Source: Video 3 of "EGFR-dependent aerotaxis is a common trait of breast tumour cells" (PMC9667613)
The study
The authors isolate epithelial (EpCAM+) cells from fresh human breast tumours, confine them under glass and test whether and how they respond to oxygen, comparing them with non-tumorigenic MCF10A cells and breast cancer cell lines.

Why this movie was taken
It is one of two example tumours filmed in the basic assay, here T7 (invasive carcinoma of no special type, grade 3, HER2-negative, ER- and PR-positive). About 4,000 cells in a 1 µL drop were left to adhere at the centre of a well of a 96-well plate, then covered at time 0 with a 6 mm glass coverslip in liquid medium; cell respiration lowers oxygen under the glass. No inhibitor or added matrix is mentioned. Single panel, transmitted light (Incucyte), no fluorescent marker; whole-well view, clock printed, 0 to 48 h in 17 frames (about 3 h apart if evenly spaced). Scale bar 0.5 mm. The frames do not name the tumour, and the journal once corrected mixed-up videos; T7 comes from the caption.

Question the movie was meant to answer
How do the cells of this tumour behave and distribute over two days of confinement?

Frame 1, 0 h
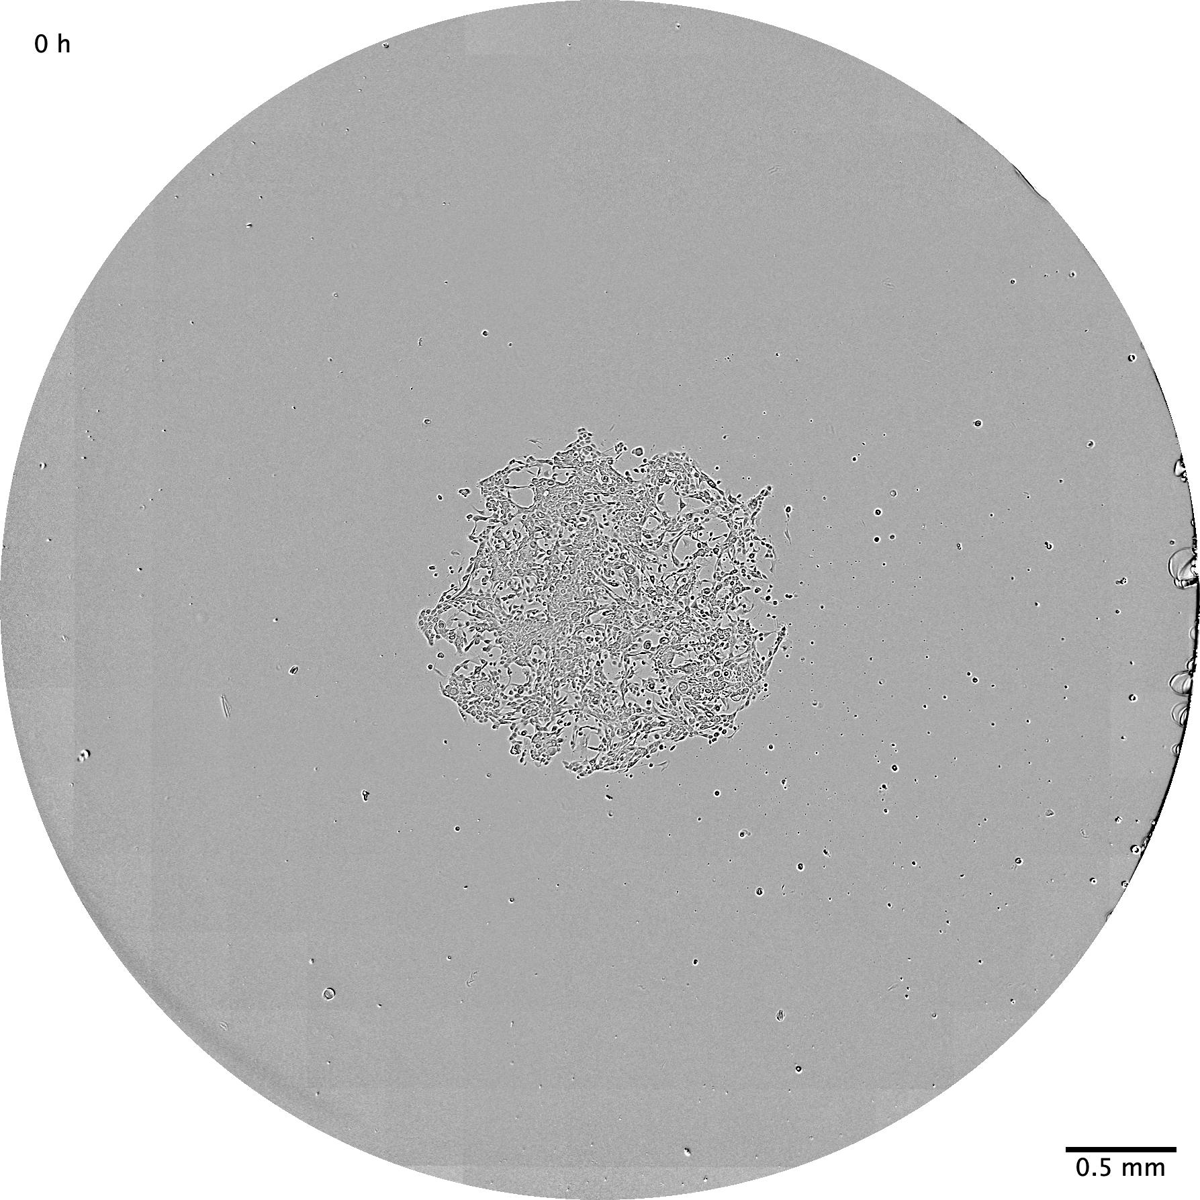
Carcinoma cells from a human breast tumour have settled as a crowded island about 1.6 mm across, beneath a coverslip that has just sealed them into a thin film of medium. Carcinoma cells of this kind attach through integrins, pull and crawl using actin and myosin, and hold neighbours through cadherin junctions. Their mitochondria consume oxygen, which under glass can be resupplied only by diffusion from the rim, roughly 1.9 to 2.3 mm beyond the island's edge. The crowded centre should therefore become hypoxic. In MCF10A cells confined the same way, oxygen fell rapidly below 1% at the centre, with a steep rise from 1 to 10% within 100 µm at the cluster's edge (PMC6208388). The experiment asks whether these tumour cells sense such a gradient and move along it, or stay, spread randomly or die.

At time 0 the island is compact but not a sealed epithelium: dense patches of cells alternate with cell-free gaps crossed by elongated, spindle-shaped cells, and the ragged edge carries short multicellular strands. This already adherent, stretched morphology suggests motile competence, though motion cannot be judged from one frame. Rounded bodies on and around the island may be loosely attached, dividing or dying cells; those scattered toward the rim are probably stray cells and debris displaced during seeding or covering, not migrants. Without an oxygen reporter, hypoxia itself remains inferred.

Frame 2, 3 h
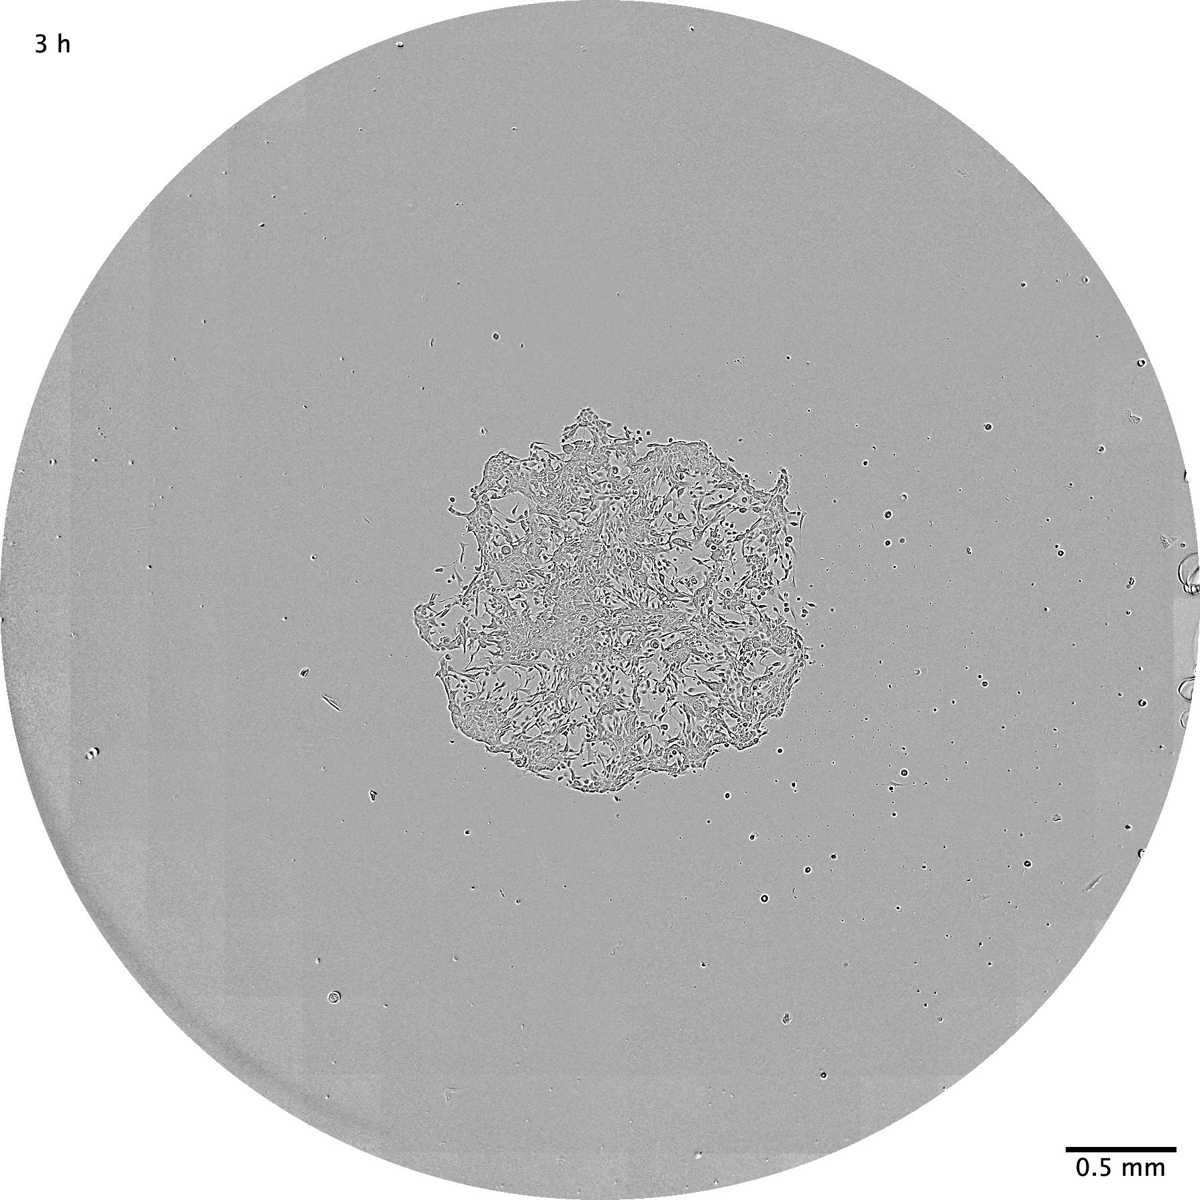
The carcinoma cells have begun to spread outward as a connected group. The island's edge has advanced roughly 40 to 110 µm on nearly all sides, while most stray cells around it keep their spacing, so this is not drift of the whole field. Three hours is too short for division to explain much of it; crawling and cell spreading, driven by actin protrusion and integrin adhesion, are more likely. Squashing by the glass is a less likely cause: in MCF10A cells under the same kind of coverslip, 7 to 10 µm of medium separates cells from glass, and migration persists with 50 µm spacers (PMC6208388).

Cells at the margin have joined into a smoother, more continuous rim, probably held by cell-cell junctions. Behind them the interior has loosened into wider gaps crossed by spindle-shaped cells, as expected if cells are redistributing outward. Few, if any, cells have clearly broken away.

Respiration may already be lowering central oxygen, but crowding and free space at the edge could drive the same expansion. Its roughly even spread in all directions fits either explanation.

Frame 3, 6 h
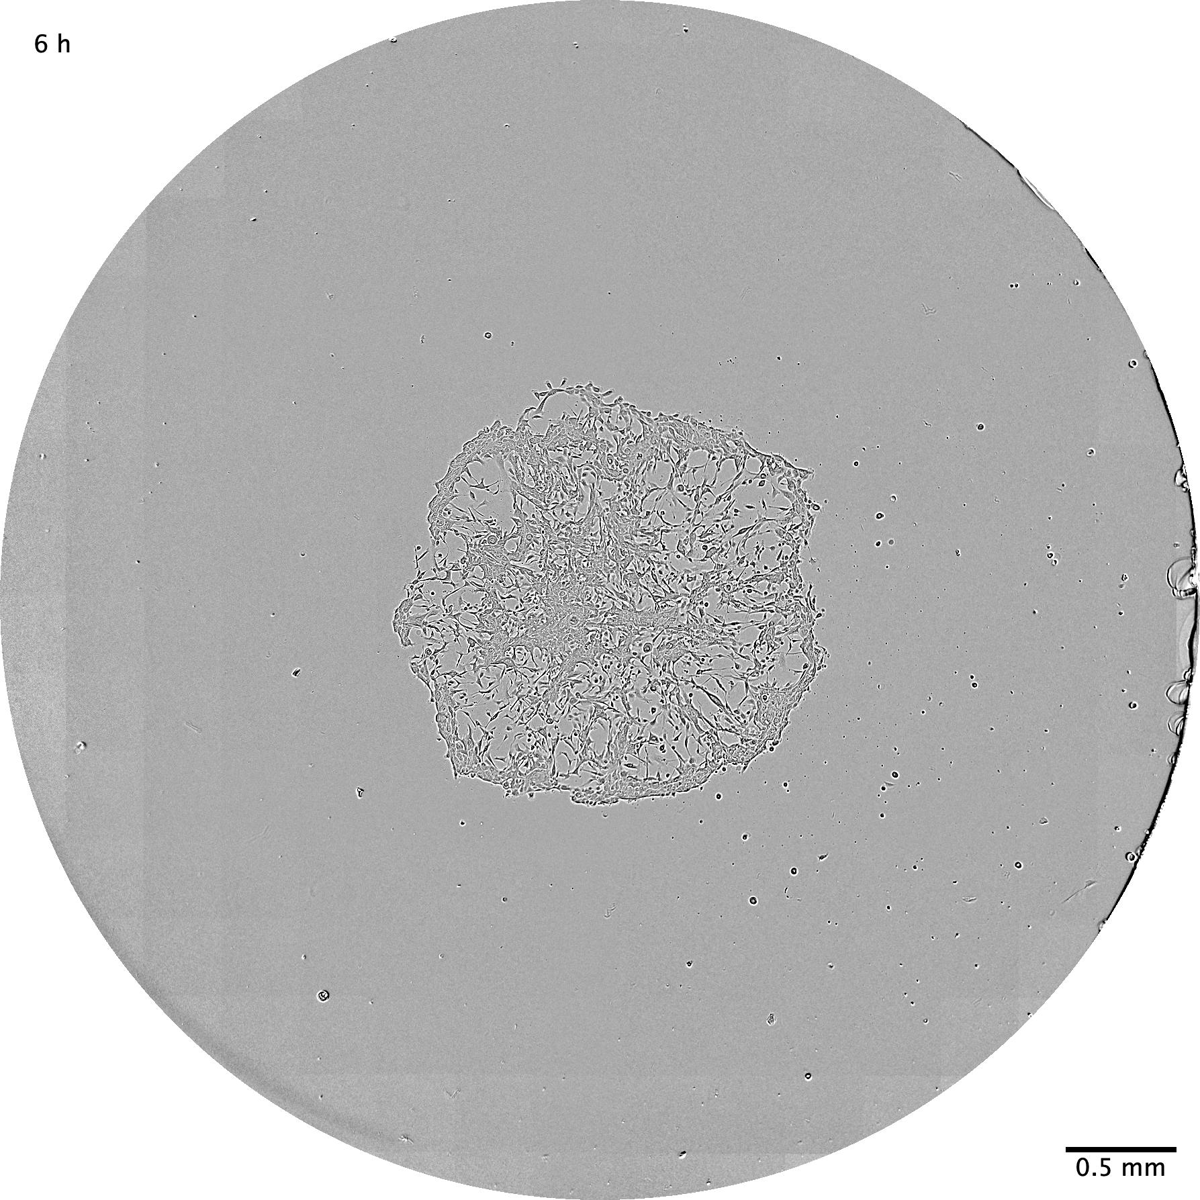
The carcinoma cells move outward faster and are sorting into a peripheral band, a few cells deep, around a sparser interior. After allowing for the shared shift of the stray cells, the margin advances about 50 to 150 µm, and the island is now nearly 2 mm across. The typical advance has risen from about 70 to 100 µm in 3 h, so brief flattening after covering explains less of the spread.

The band is more continuous than at 3 h, including along one flank where loose spindle cells have largely closed up, although openings remain on the opposite flank, away from the visible rim. Almost no cells run ahead alone. Behind the band, cell-free gaps have widened, crossed by radially stretched cells and strands linking a still-dense centre to the margin. Their alignment suggests tension from outward traction by rim cells, with followers trailing.

A crowded margin leaving gaps behind argues against simple pushing from the centre and favours active outward migration. Rings also form in Dictyostelium confined under glass and responding to self-generated oxygen gradients (PMC8378850), but leader-cell traction and free space could do the same here.

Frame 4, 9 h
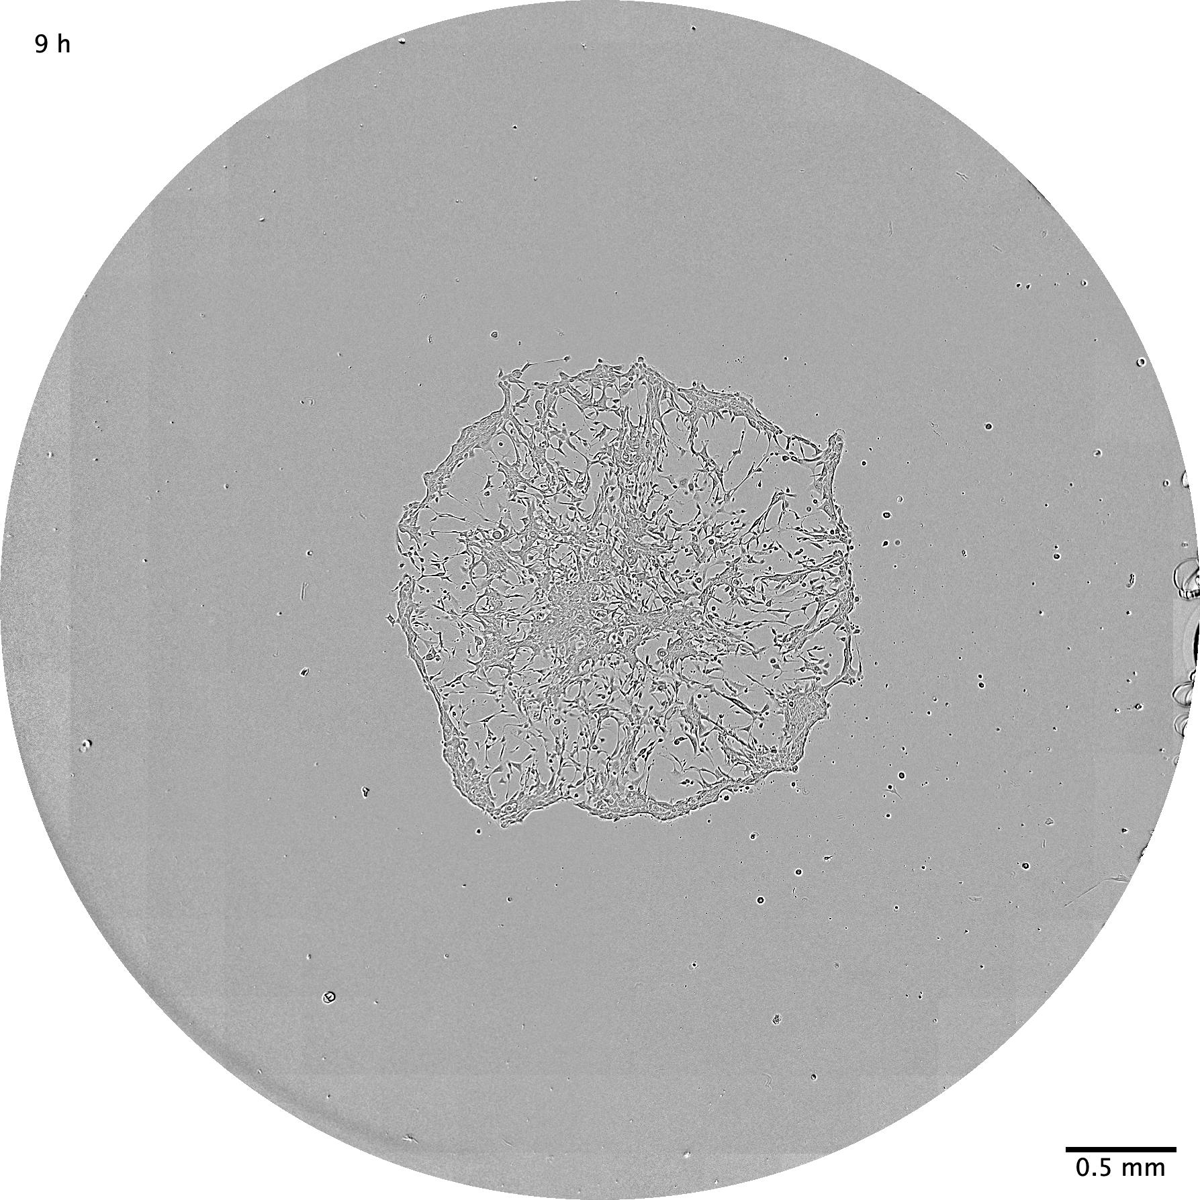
The carcinoma cells now travel outward as a distinct ring that is pulling away from its followers, leaving a dense core behind. Corrected for the shared shift of the stray cells, most of the margin advances about 40 to 120 µm and one corner nearly 200 µm, widening the island to about 2.1 to 2.2 mm without clear slowing.

Spread is less even than at 3 h. Compact groups form protruding corners, joined by thin chains or concave arcs, and one notch indents the margin. The ring is almost but not quite closed: small openings, under 0.1 mm wide, interrupt it on flanks away from the visible rim, where cells are sparse. The island is nearly centred under the glass, so distance to the oxygenated rim explains little of this; local leader groups and tension along the band probably matter more.

Gaps just inside the ring have enlarged, and radial strands still tether parts of it to the core. Cells are stretched over a longer perimeter, yet almost none escape singly, so cohesion largely holds. Directed migration is better supported, but an oxygen cue remains inferred.

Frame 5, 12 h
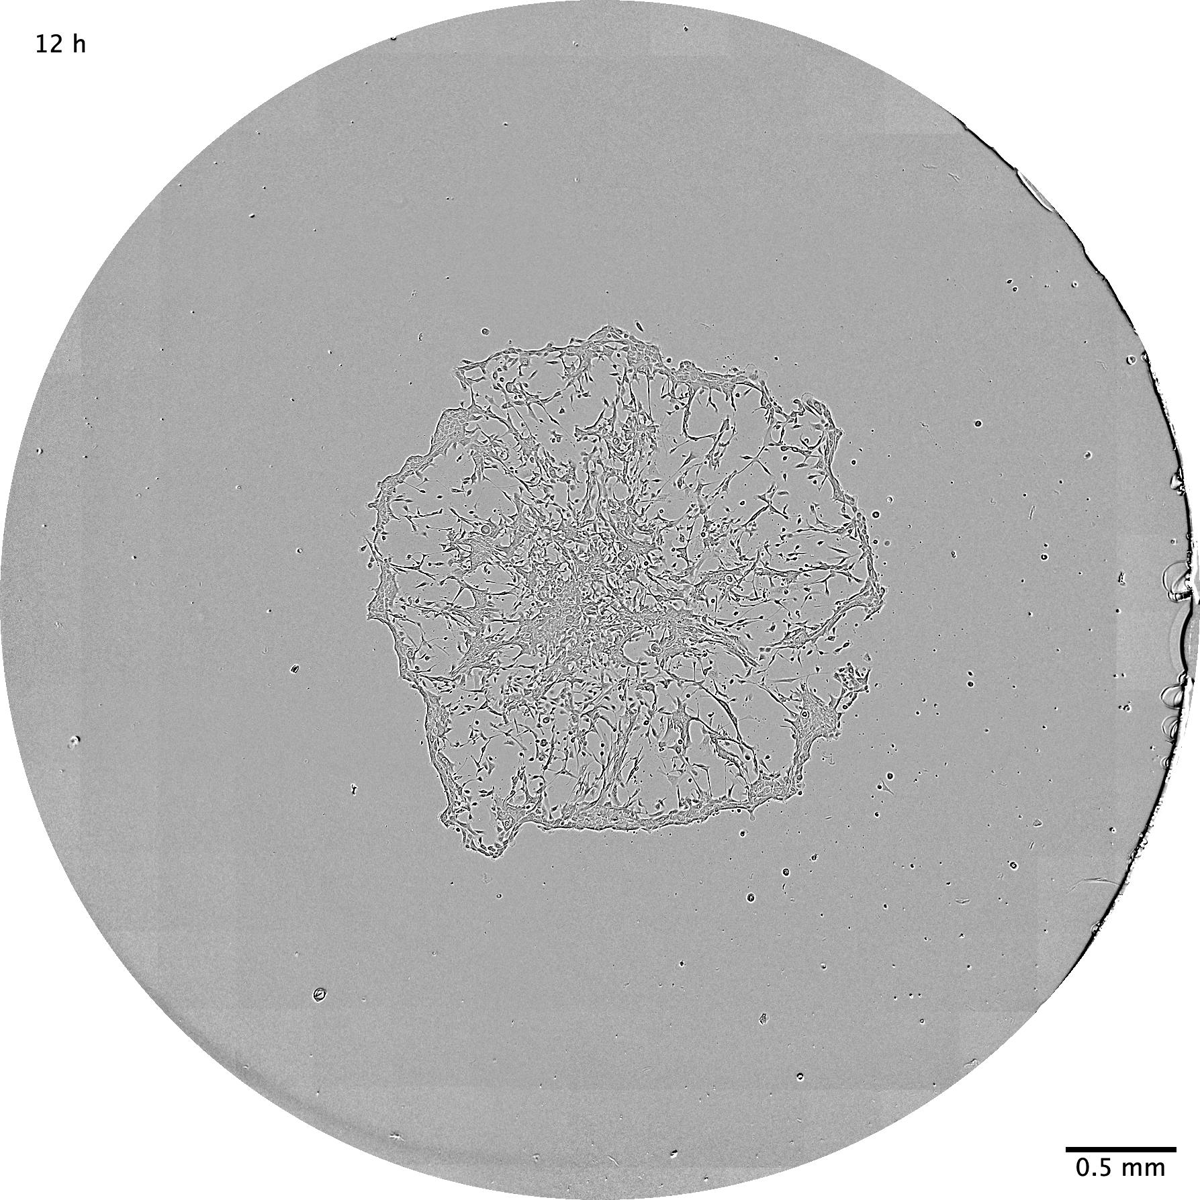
The ring keeps migrating outward, but it is being stretched beyond what its junctions can hold on the flank facing the visible rim, where it has newly broken. After correcting for the shared shift of the stray cells, most of the margin advances about 60 to 160 µm, and the island reaches about 2.4 mm across.

At the break, the thin bridge of cells beside a thick lobe has opened. One free end now trails back toward the core, and the other ends in a loose cluster of separate-looking cells. Tension along a lengthening perimeter with too few cells is a likely cause; locally weak adhesion or cell death there could contribute. The earlier view that cohesion holds now needs a local exception.

Elsewhere the opposite happens: the small openings seen at 9 h are now spanned by thin chains of cells, so contacts are probably being gained as well as lost. Both ends at the new break keep groups at the outer margin, so a complete ring is not required for outward position. Between ring and core, more cells lie singly, suggesting that followers are losing contact while the dense core persists.

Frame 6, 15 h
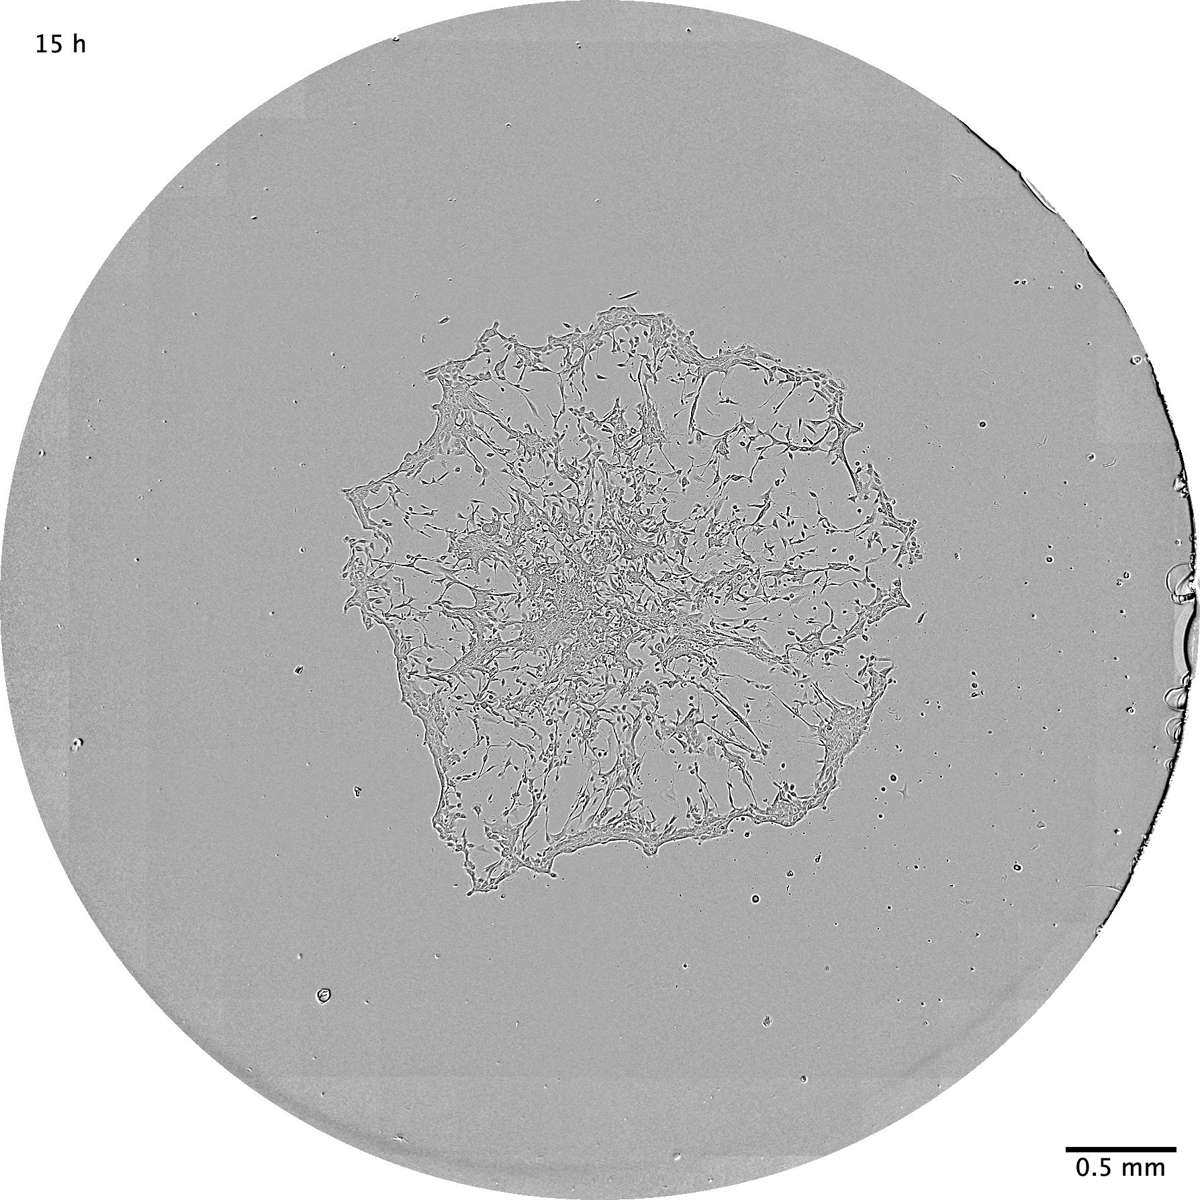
The ring is fragmenting into separate groups that all keep migrating outward. Besides the 12 h break, gaps have opened beside the neighbouring corner and on the opposite flank, where the thin bridge formed by 12 h has parted again, as expected if outward-pulling cells strain thin bridges faster than new or following cells can fill them. After correcting for shared shift, most of the margin advances about 80 to 150 µm, similar to before, and the island reaches roughly 2.6 mm across.

Broken ends neither round up nor recoil to the core. The loose cluster at the old break now forms a drawn-out arm continuous with its lobe, so it was probably not dying. At least one thick radial strand no longer reaches the ring, its tip ending freely behind it.

A few elongated single cells now lie just ahead of the margin, likely escapers. Continued advance by fragments weakens ring-wide tension as the driver and fits cells following a local outward cue, such as oxygen; free space ahead remains an alternative.

